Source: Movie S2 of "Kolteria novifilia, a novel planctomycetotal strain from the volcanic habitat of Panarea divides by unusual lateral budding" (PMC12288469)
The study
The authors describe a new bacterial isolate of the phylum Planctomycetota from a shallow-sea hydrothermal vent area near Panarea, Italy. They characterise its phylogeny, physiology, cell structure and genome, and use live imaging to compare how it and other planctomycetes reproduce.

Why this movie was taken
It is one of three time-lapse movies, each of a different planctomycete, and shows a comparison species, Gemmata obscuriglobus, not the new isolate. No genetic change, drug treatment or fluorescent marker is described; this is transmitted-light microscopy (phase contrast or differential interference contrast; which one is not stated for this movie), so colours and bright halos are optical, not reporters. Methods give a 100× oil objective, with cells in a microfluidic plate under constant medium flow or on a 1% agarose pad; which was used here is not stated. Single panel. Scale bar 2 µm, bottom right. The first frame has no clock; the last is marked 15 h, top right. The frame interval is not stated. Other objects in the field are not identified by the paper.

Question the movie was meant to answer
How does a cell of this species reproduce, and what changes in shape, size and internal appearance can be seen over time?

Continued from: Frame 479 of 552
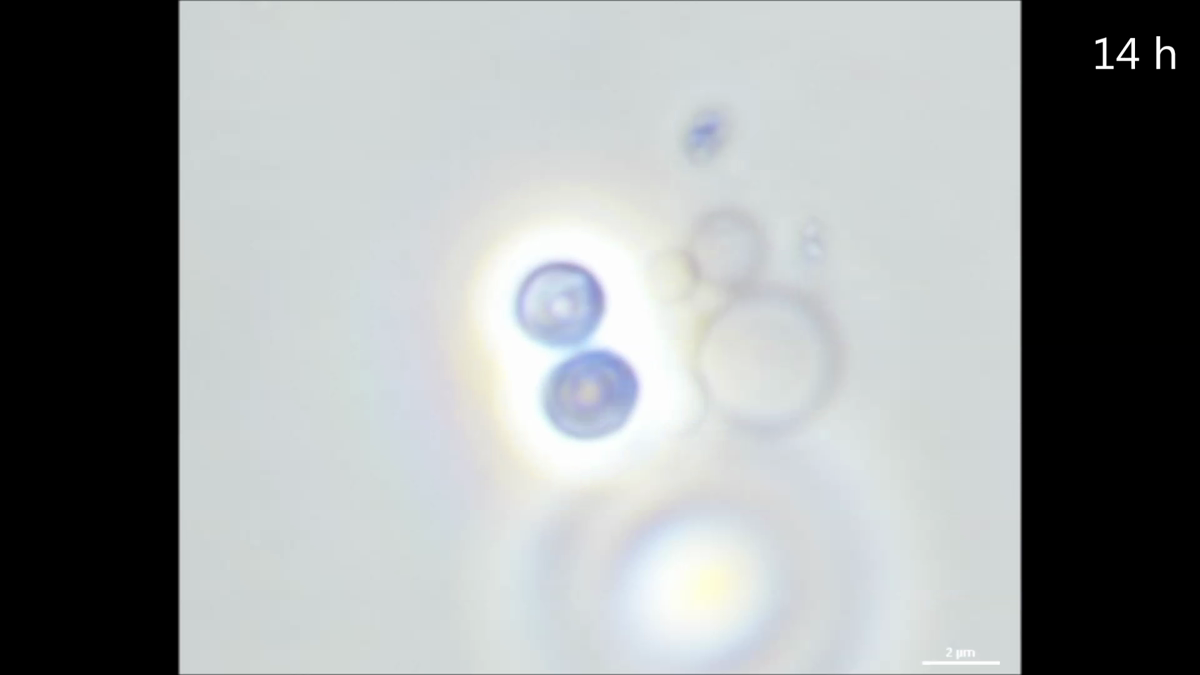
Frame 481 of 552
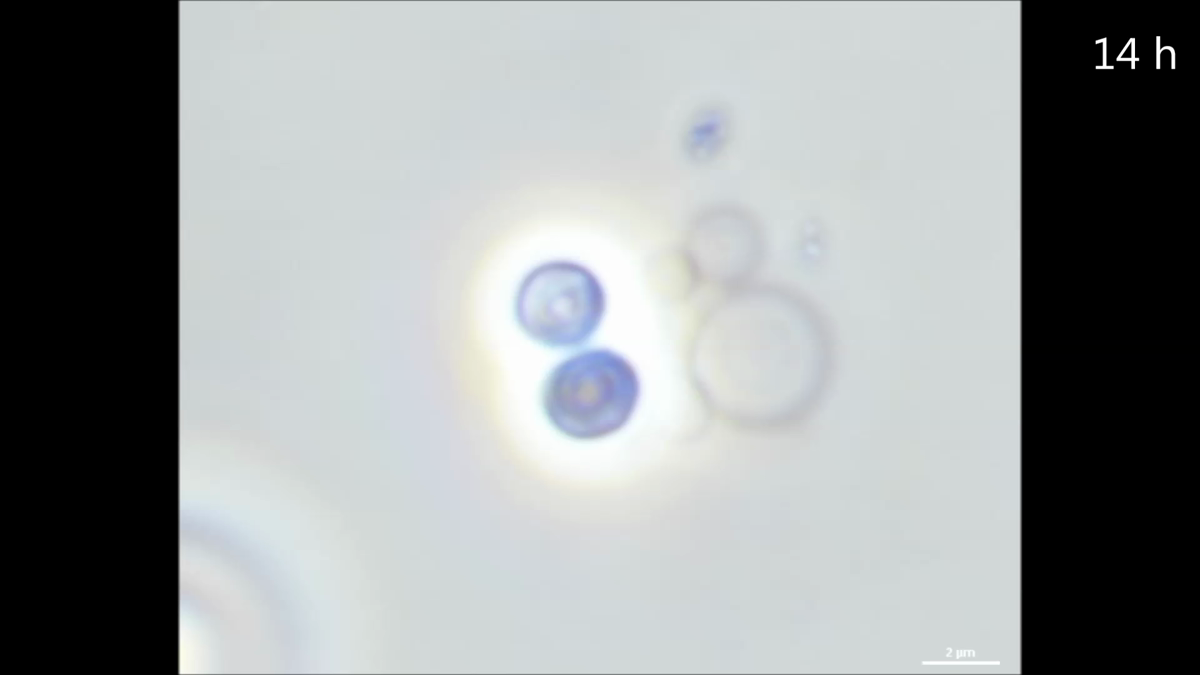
The daughter darkens further while the mother still does not change. Over these roughly 5 minutes the daughter's interior loses about as much brightness again as it did just before, and her rings become a little clearer, although the blurred body near her has gone. Stray light from that body, which I offered as a cause, is therefore unlikely. Her width holds at about 2.4 µm. A slight tilt or change in her height could still explain the contrast, as could a change in her contents or reorganised membranes, but the mother shows no matching change. Neither cell shows budding or growth, and the interval is too short for either to be measurable.

The pale spheres shift together about 0.2 µm toward the pair while the small fixed object and both cells stay put. The spheres are thus probably stuck to one another but only loosely tethered. The largest stays near 3.6 µm, so it is neither filling nor leaking detectably.

A blurred body now at the field's edge, beyond the pair, may be the same drifter or another.

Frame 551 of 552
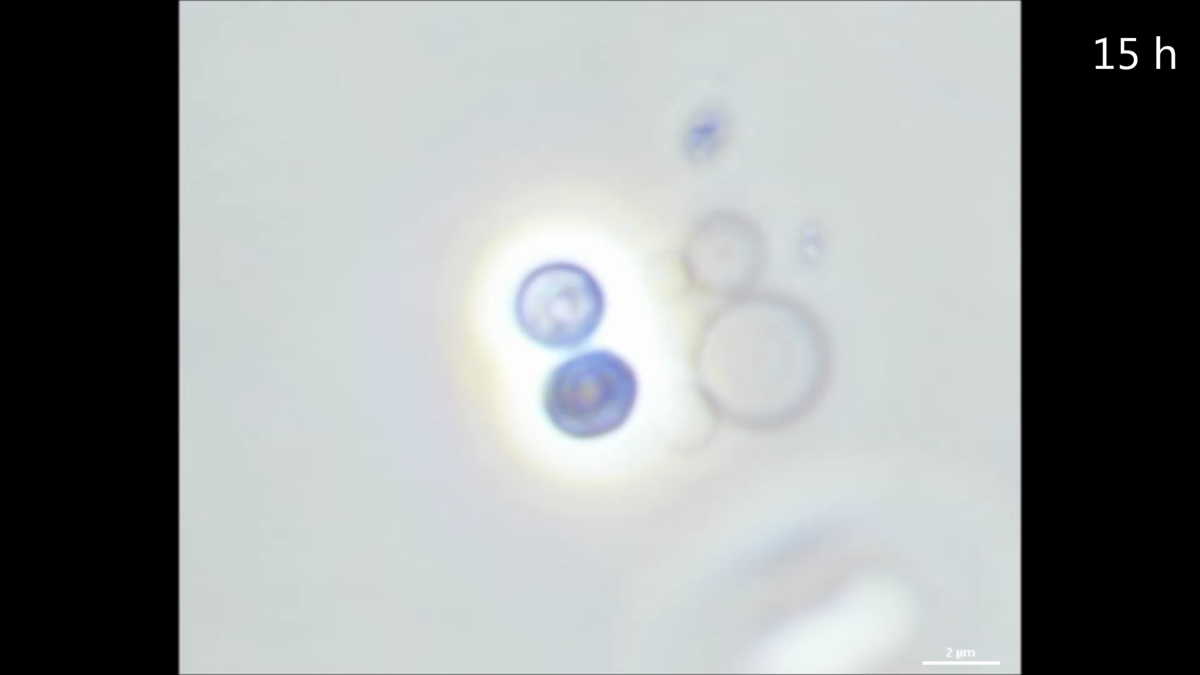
The mother and daughter end the recording as two neighbouring cells with no new bud in profile. Over nearly 2 h the mother stays near 2.3 µm, while the daughter narrows slightly, from about 2.4 to 2.35 µm, so neither shows net growth. The movie therefore supports one budding cycle with no visible second. In earlier time-lapse work, mothers budded again 2-4 h after separation and daughters after 3-5.5 h (PMC2656463). If these two separated when the line between them first cleared, over 6 h ago, they are late: conditions may have slowed them, the events around the spheres may have stressed them, they may have parted later, or a bud may be hidden along the line of sight.

The daughter stays darker, ringed and slightly oval with almost constant brightness, while her mother remains paler and brightens a little. That lasting difference makes a brief optical disturbance less likely, but tilt, altered contents or stress remain possible.

The largest pale sphere narrows by about 7%, to 3.3 µm, nearly all in the first half hour, then holds steady. A sealed vesicle or ghost may have lost fluid until it balanced with the medium, though its rim sharpens at the same time, so a change in height could contribute. Another sphere beside the daughter becomes clearer, but it is not convincingly attached to her as a bud. A speck on the large rim comes and goes, and the latest blurred visitor is out of focus.

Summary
*Gemmata obscuriglobus* lacks FtsZ and is known to reproduce by budding: a daughter swells from one site while the mother largely keeps her size, taking about 12 h from initiation to separation (PMC2656463). Here a round cell, about 2.4 µm wide, shows no bud in profile through the 5 h label, although she pales steadily and her halo strengthens while fixed bodies nearby keep their contrast. Around frame 197 (roughly 5.5 h elapsed) a lobe about 1.8 µm wide comes into view within about fifteen minutes, much too fast for growth. Most likely it was a bud built along the line of sight, and the pair then rolled sideways; the mother's paleness ends with the roll. A cell landing on her is less likely but not excluded. The daughter then widens quickly, matching the mother (near 2.3 µm) about an hour and a half later, and slowly exceeds her. By the 10 h label a pale line between them is clearer, with only about 0.05 µm more between centres. Both pale again for hours. At the 13 h label low-contrast spheres appear beside them, and in the same 5-minute step both cells darken; the daughter darkens again 25-30 minutes later. No second bud is visible by the end.

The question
The movie answers this partly. It supports budding: the smaller daughter enlarges while the mother holds her size (frames 203-305), ending slightly larger than her. This differs from a cell elongating and splitting in the middle. Separation is suggested by the line that clears around frames 308-320, but it is not proved: the line is faint when the cells are pale and is briefly bridged around frame 464. The cycle's beginning is not shown, because no bud can be seen starting (frames 1-188) and its first appearance reflects tilting. Bud site, onset and total growth time are therefore unknown. Inside, both cells develop patchy or ringed, pale-centred patterns, but neither DNA nor membranes can be identified.

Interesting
1. Cell paleness behaves like a hidden size signal. It climbs for hours before the bud tips out and drops when it does, then climbs again in both cells. Optical thickness from a stacked bud, or lifting of the cell, could explain the first rise; the second could be added mass or hidden new buds. Field-wide focus drift is unlikely because fixed bodies do not change. Confidence in the pattern is high, in the cause low to moderate. Quantitative phase imaging with focus stacks and a membrane dye would separate these.

2. The spheres and the darkening of both cells begin in the same 5 minutes. The largest sphere swells from about 2.9 to 3.7 µm in some 20 minutes, then narrows to 3.3 µm and holds. Loss of contents from the cells, lysis of something hidden beside them, or drifting ghosts could explain this. Confidence in the shared timing is high, in its cause low; height changes may exaggerate the sizes. Membrane, DNA and viability dyes, and osmotic shifts, would test it.

3. The daughter darkens a second time while the mother does not, and narrows from about 2.5 to 2.35 µm between the spheres' appearance and the end. Loss of water or contents, reorganised membranes or tilt are possible. The difference is clear and lasts about 2 h, but its cause is not. Phase imaging with DNA and membrane dyes would help.

